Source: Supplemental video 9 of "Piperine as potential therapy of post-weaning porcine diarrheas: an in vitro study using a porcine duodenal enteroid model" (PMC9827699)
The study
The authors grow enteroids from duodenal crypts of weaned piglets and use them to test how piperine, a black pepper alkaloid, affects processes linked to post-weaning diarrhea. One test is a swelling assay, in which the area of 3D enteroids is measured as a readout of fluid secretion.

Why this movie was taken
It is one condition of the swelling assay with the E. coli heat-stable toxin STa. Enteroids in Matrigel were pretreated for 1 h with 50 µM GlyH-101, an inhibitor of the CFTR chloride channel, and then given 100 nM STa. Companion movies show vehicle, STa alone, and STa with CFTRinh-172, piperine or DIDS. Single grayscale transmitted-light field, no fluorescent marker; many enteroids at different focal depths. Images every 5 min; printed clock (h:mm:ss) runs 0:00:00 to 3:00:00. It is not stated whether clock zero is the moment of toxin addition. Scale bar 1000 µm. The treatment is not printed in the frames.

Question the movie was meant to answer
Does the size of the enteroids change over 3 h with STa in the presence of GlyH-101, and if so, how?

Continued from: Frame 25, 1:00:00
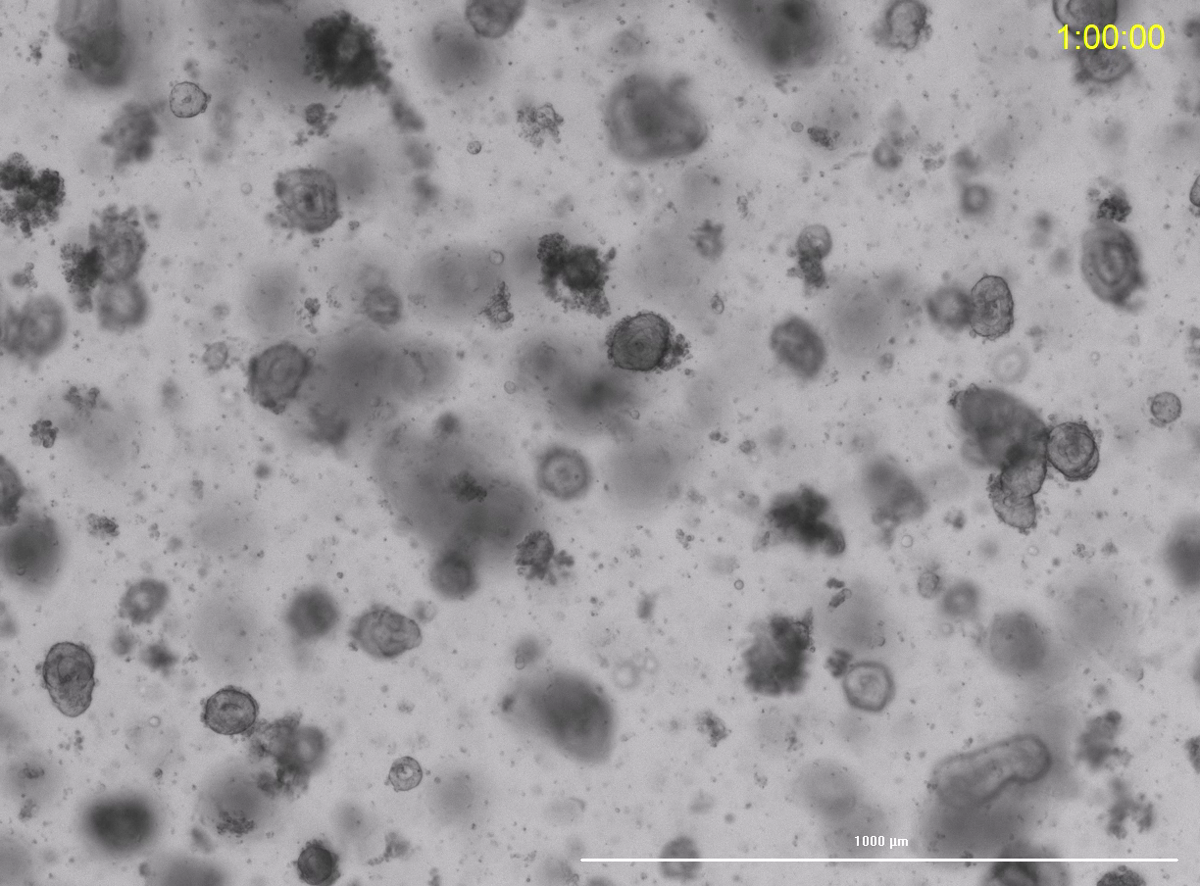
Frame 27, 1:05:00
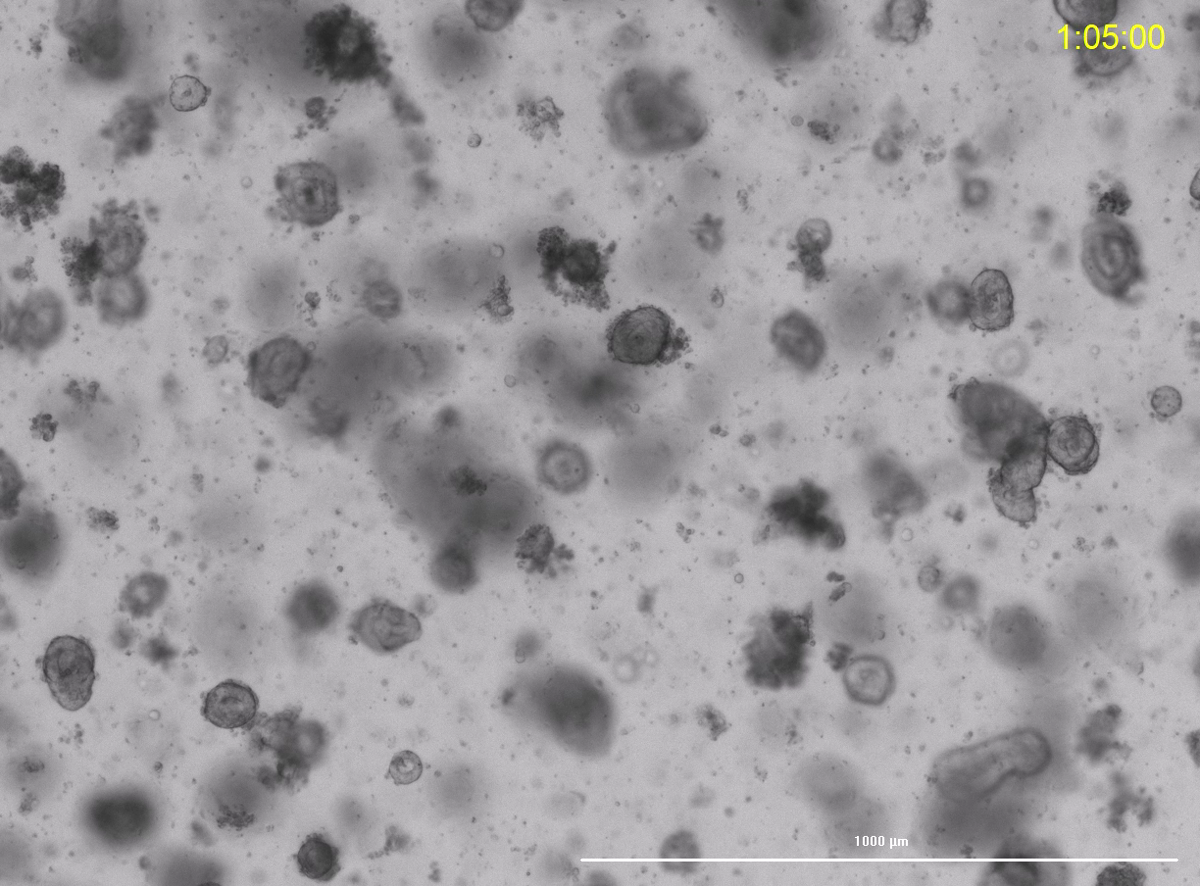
The epithelium adds no measurable fluid between 1:00 and 1:05. The rounded enteroid with shed cells against its flank and the clear thin-walled cysts keep their diameters to within about a pixel (2 µm). The two-lobed sac keeps its waist, and the cyst beside the large cluster keeps its contact. Enteroids and debris shift together by roughly 10 µm. Five minutes is too short to show the slow gain or darkening seen in some enteroids.

Two states could underlie this near-balance, low flux or cancelling fluxes, but a third belongs with them: the epithelium could secrete while fluid leaks back out between the cells, leaving the sac at constant size. The frames show no rupture or collapse, but a fine paracellular leak would be invisible here. GlyH-101 limiting chloride exit fits, though it is not the only reading.

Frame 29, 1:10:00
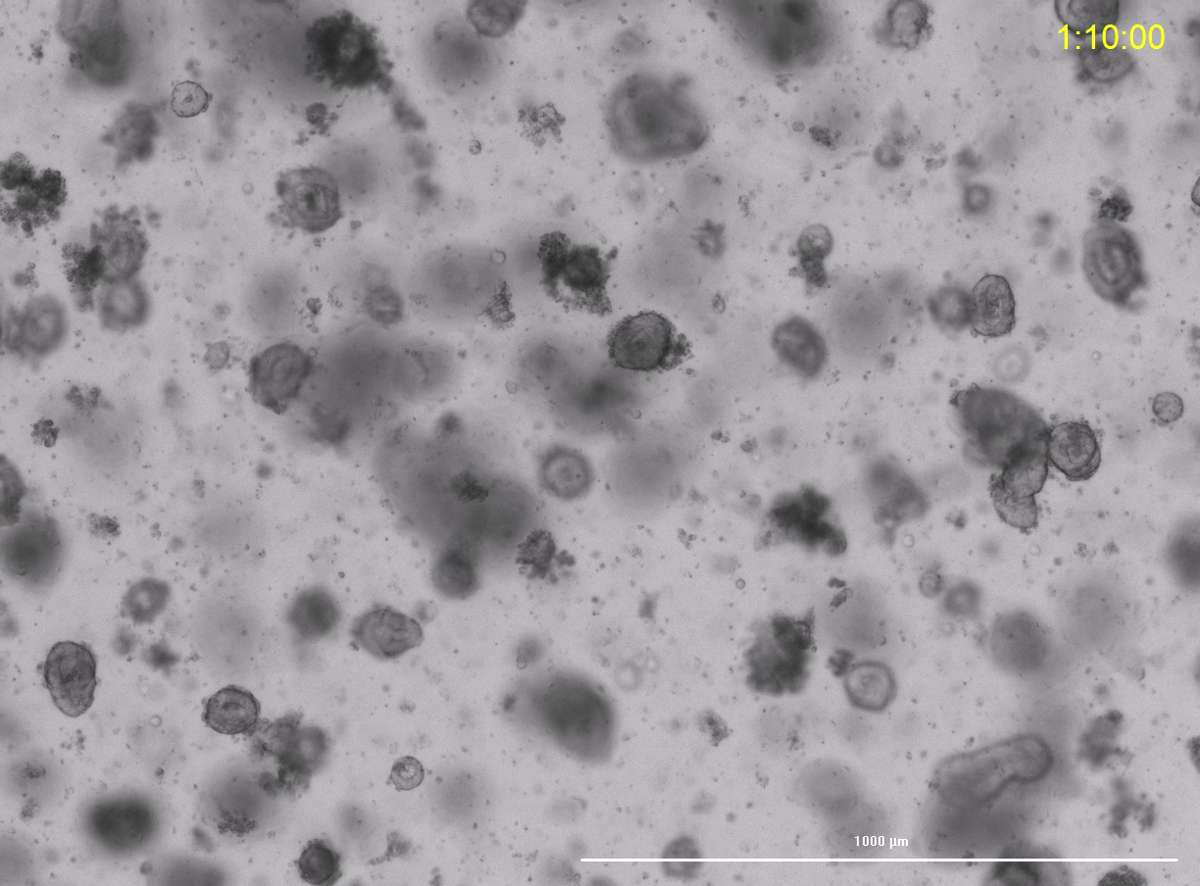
The epithelium adds no clear fluid by 1:10. The ring-shaped cyst near the middle of the field and the rounded enteroid with shed cells on its flank keep their outlines to within about a pixel (2 µm), and the two-lobed sac keeps its waist, while enteroids and debris shift together by roughly 10 µm. Luminal volume is therefore near steady state over this interval. The two-lobed sac continues to darken through its centre, a change in its cells or contents without obvious growth.

In other intestinal organoids, GlyH-101 is commonly combined with CFTRinh-172 to suppress forskolin-induced swelling, which does not test it alone. In this study's companion culture, enteroids given forskolin with GlyH-101 alone have already enlarged by about half in area at this time. GlyH-101 from outside therefore does not always stop swelling in these pig enteroids. Restrained chloride exit remains possible under the weaker STa stimulus, but cannot be assumed from the presence of the blocker.

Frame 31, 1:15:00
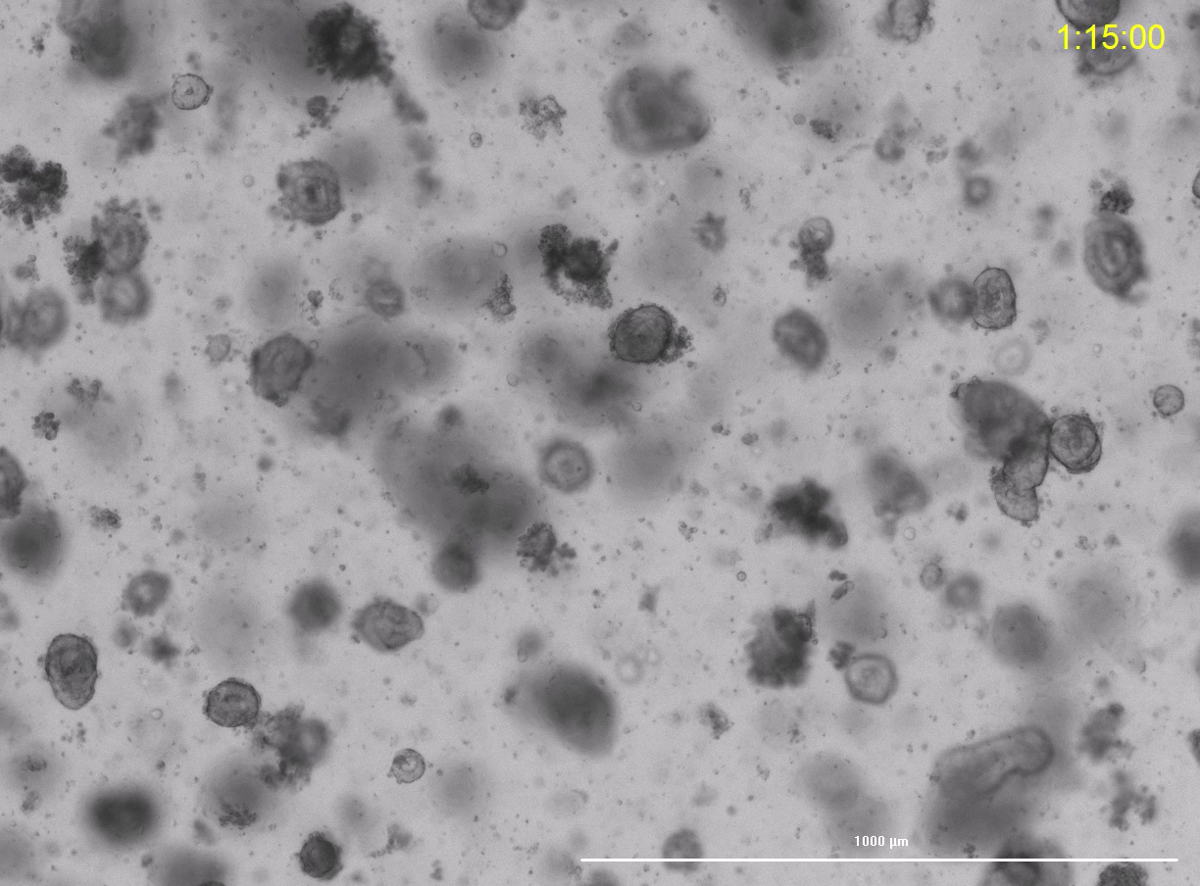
The epithelium adds no clear fluid between 1:10 and 1:15. The ring-shaped cyst, the thin-walled cyst near the two-lobed sac and the rounded enteroid with shed cells on its flank keep their diameters to within about a pixel (2 µm). The two-lobed sac keeps its waist. Enteroids and debris shift together by roughly 12 µm.

The wall of the ring-shaped cyst shows no clear thickening, so its cells are not visibly swelling while luminal volume holds steady. That is compatible with limited chloride exit: in other epithelia, a rise in cell chloride slows NKCC1, so entry falls to match exit and the cells need not swell. Chloride uptake could be idling in this way here. The wall edge is too soft to exclude a small change, however, and the increasing opacity of several other enteroids means that cell volume or cell condition may be shifting without a change in outer size.

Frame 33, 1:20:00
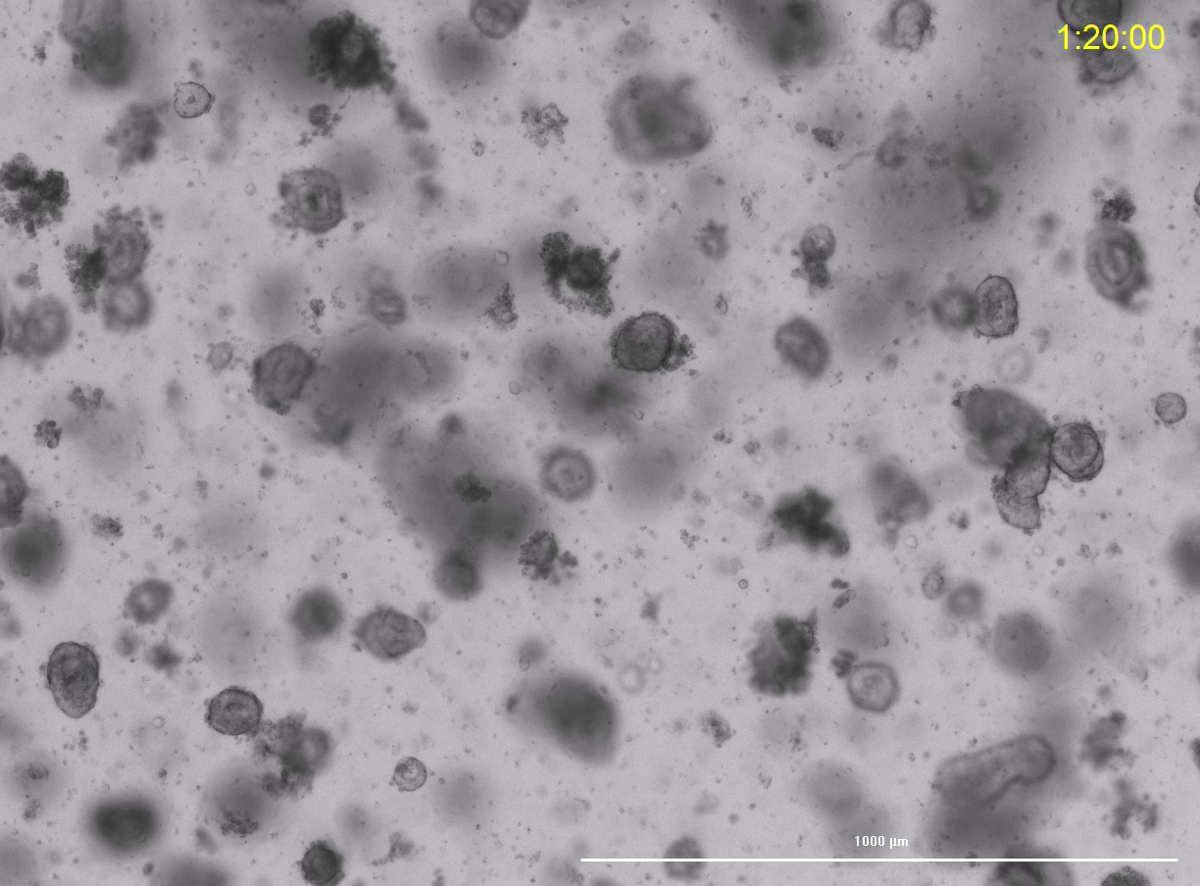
The epithelium adds no measurable fluid between 1:15 and 1:20. The cyst against the large cluster and the ring-shaped cyst keep their diameters to within about a pixel (2 µm), the oval enteroid keeps its contact with a blurred neighbour, and the two-lobed sac keeps its waist. The field drifts together by roughly 14 µm.

One thing is new: a diffuse shadow at least 300 µm across has appeared over the small enteroids above the oval one. No enteroid could secrete or grow to that size in five minutes while its neighbours stay still, so this is probably a loose clump of cells or matrix drifting far out of focus, perhaps in the medium above the gel. The small ring-shaped enteroid at its edge looks altered but has not clearly changed size. The shadow is separate from the gradual darkening of individual enteroids, which is spread over the field and follows their outlines.

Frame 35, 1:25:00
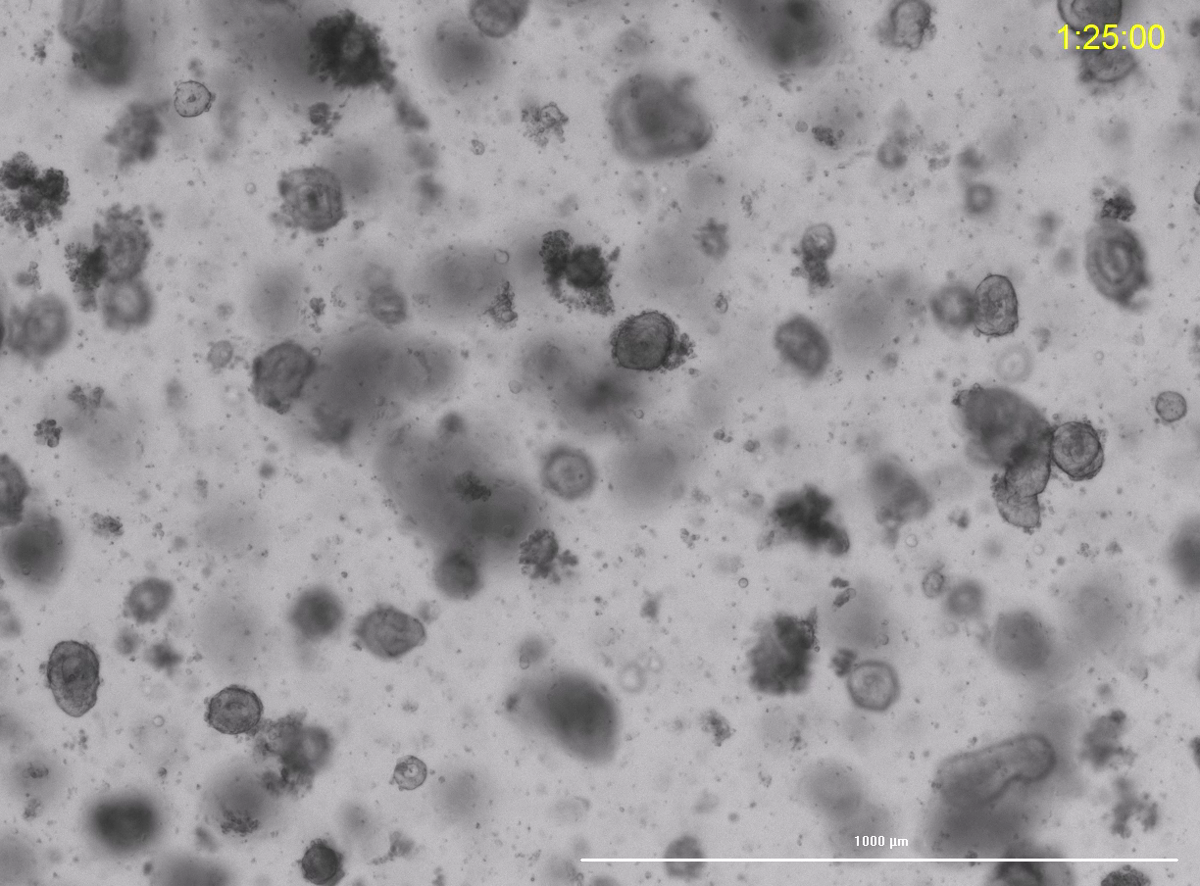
The epithelium adds no clear fluid between 1:20 and 1:25. The cyst against the large cluster and the two-lobed sac keep their size and contacts to within about a pixel (2 µm).

The broad shadow has gone, and the small enteroids beneath it are back in clear view, the ring-shaped one with a rounded wall and pale centre. Its altered look at 1:20 was therefore optical, not a response of its cells. Material that crosses so quickly, leaving the enteroids in place, was probably floating in the medium above the gel.

Since 0:05 most sharp enteroids have gained only a few percent in diameter, and the ovoid one with the paler end about 6-8%. For an 85 µm cyst, a gain below 4 µm means average net secretion under about 0.2 µL/cm²/h; the ovoid enteroid's gain would need roughly 0.2-0.3. Stimulated intestinal monolayers elsewhere can reach a microlitre or more. Secretion is therefore weak rather than wholly absent, with its cause unproven.

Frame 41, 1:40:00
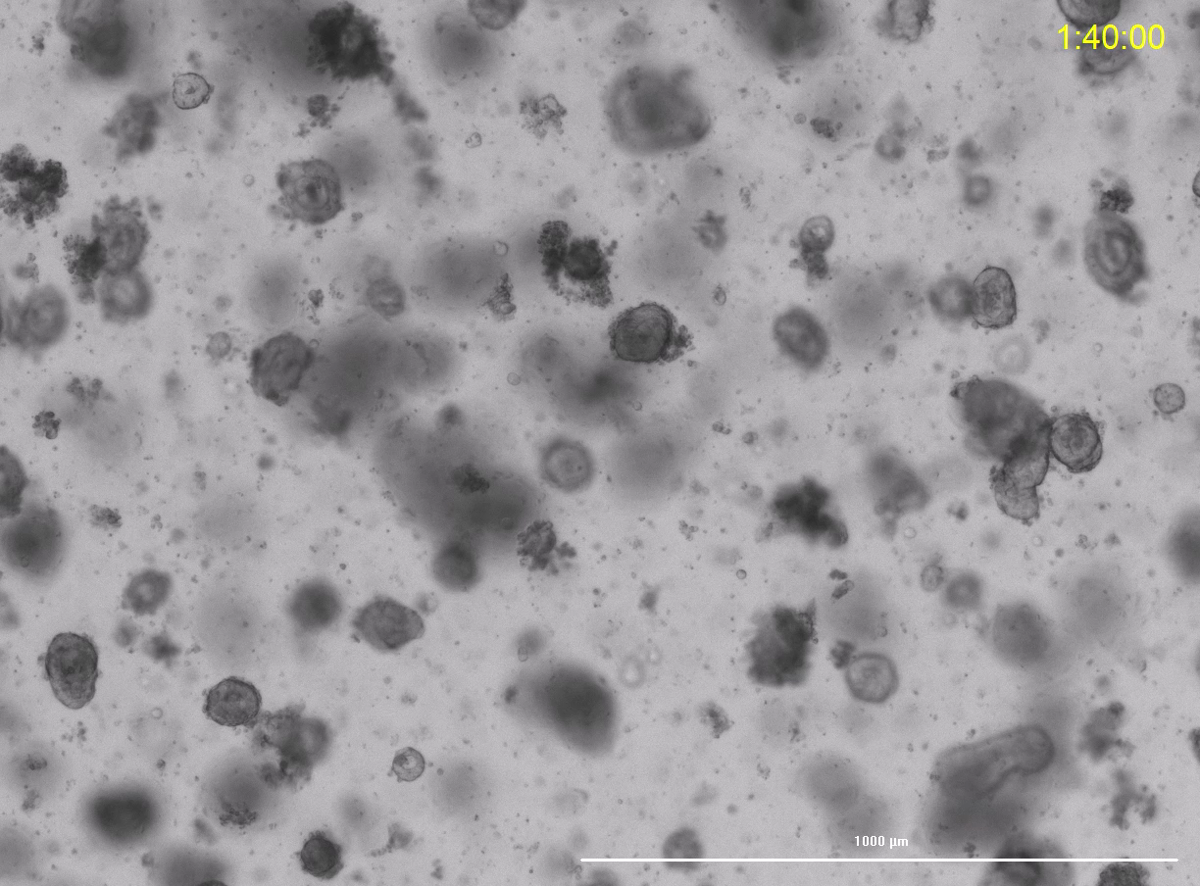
The epithelium adds little or no net fluid between 1:25 and 1:40. The rounded enteroid neither presses into nor pulls away from the shed cells on its flank. The ring-shaped cyst keeps its diameter to within about a pixel (2 µm), with a small dark speck still at the same distance from its wall, and the two-lobed sac keeps its waist. The ovoid enteroid that had been widening has levelled off near 108 µm. Enteroids and debris shift together by roughly 14 µm.

The main change is opacity. The thin-walled cyst, the ring-shaped cyst, the ovoid enteroid and many deeper sacs all let less light through than at 1:25, while debris stays sharp. More scattering cells, or lumens filling with mucus or shed cells, could do this.

Block by GlyH-101 is reversible, and in other cells it half-blocks CFTR at roughly 1-6 µM, depending on membrane voltage. The 50 µM given here should exceed that, but the luminal dose was not measured.

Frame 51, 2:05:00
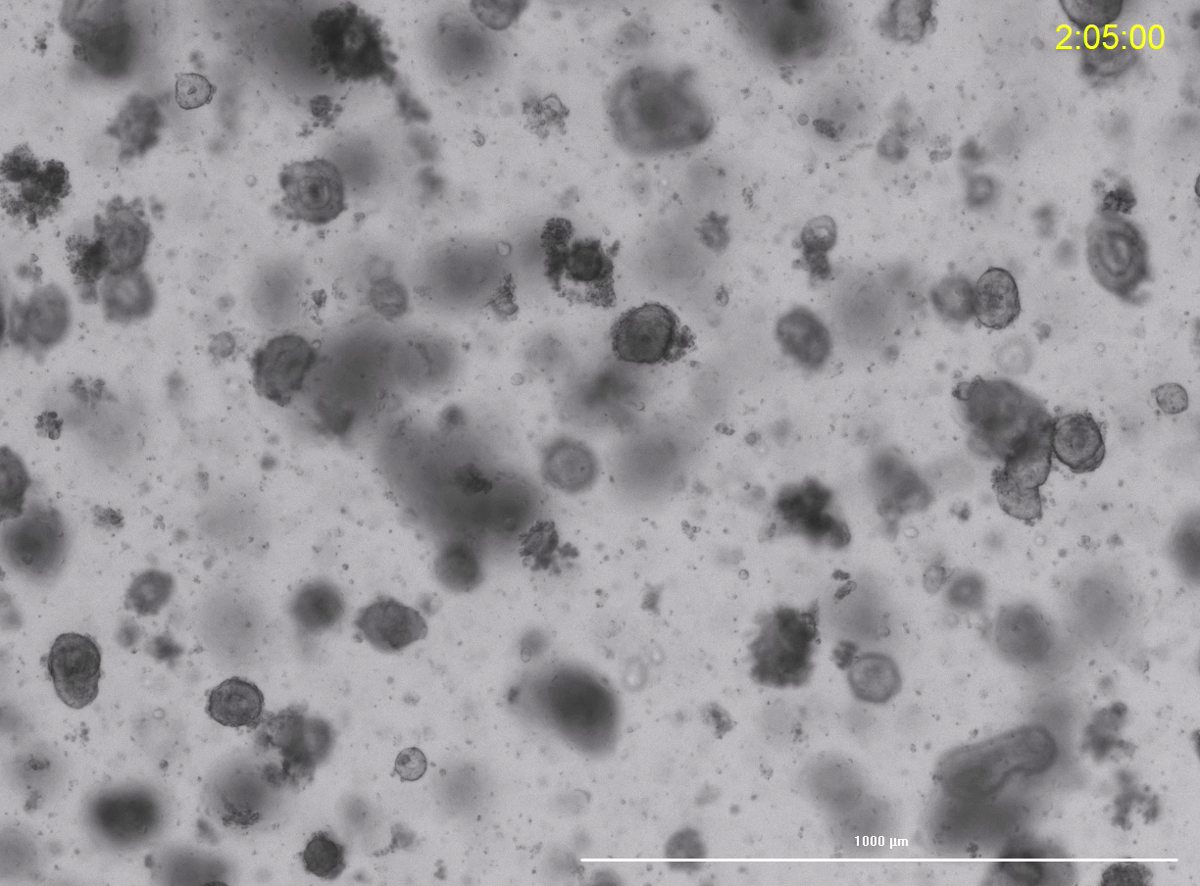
The epithelium has darkened further by 2:05 without adding measurable fluid. The ring-shaped cyst, the rounded enteroid with shed cells on its flank and the two-lobed sac keep their size to within about a pixel or two since 1:40. The centres of the ring-shaped cyst, the thin-walled cyst and many other enteroids are greyer, while debris at the same depth is as sharp as before, so defocus is an unlikely cause. Their cells may be scattering more light, or the lumens may be filling with mucus or shed cells.

One local change is abrupt. Between 1:50 and 1:55, a blurred body between the rounded enteroid and the ring-shaped cyst became smaller and fainter, separating from the dark smudge beside it, and it has stayed that way. An out-of-focus sac may have ruptured and emptied, or loose cells or matrix at another depth may have moved. The blur cannot decide. The sizes of neighbours did not change with it, so it was not a shared collapse.

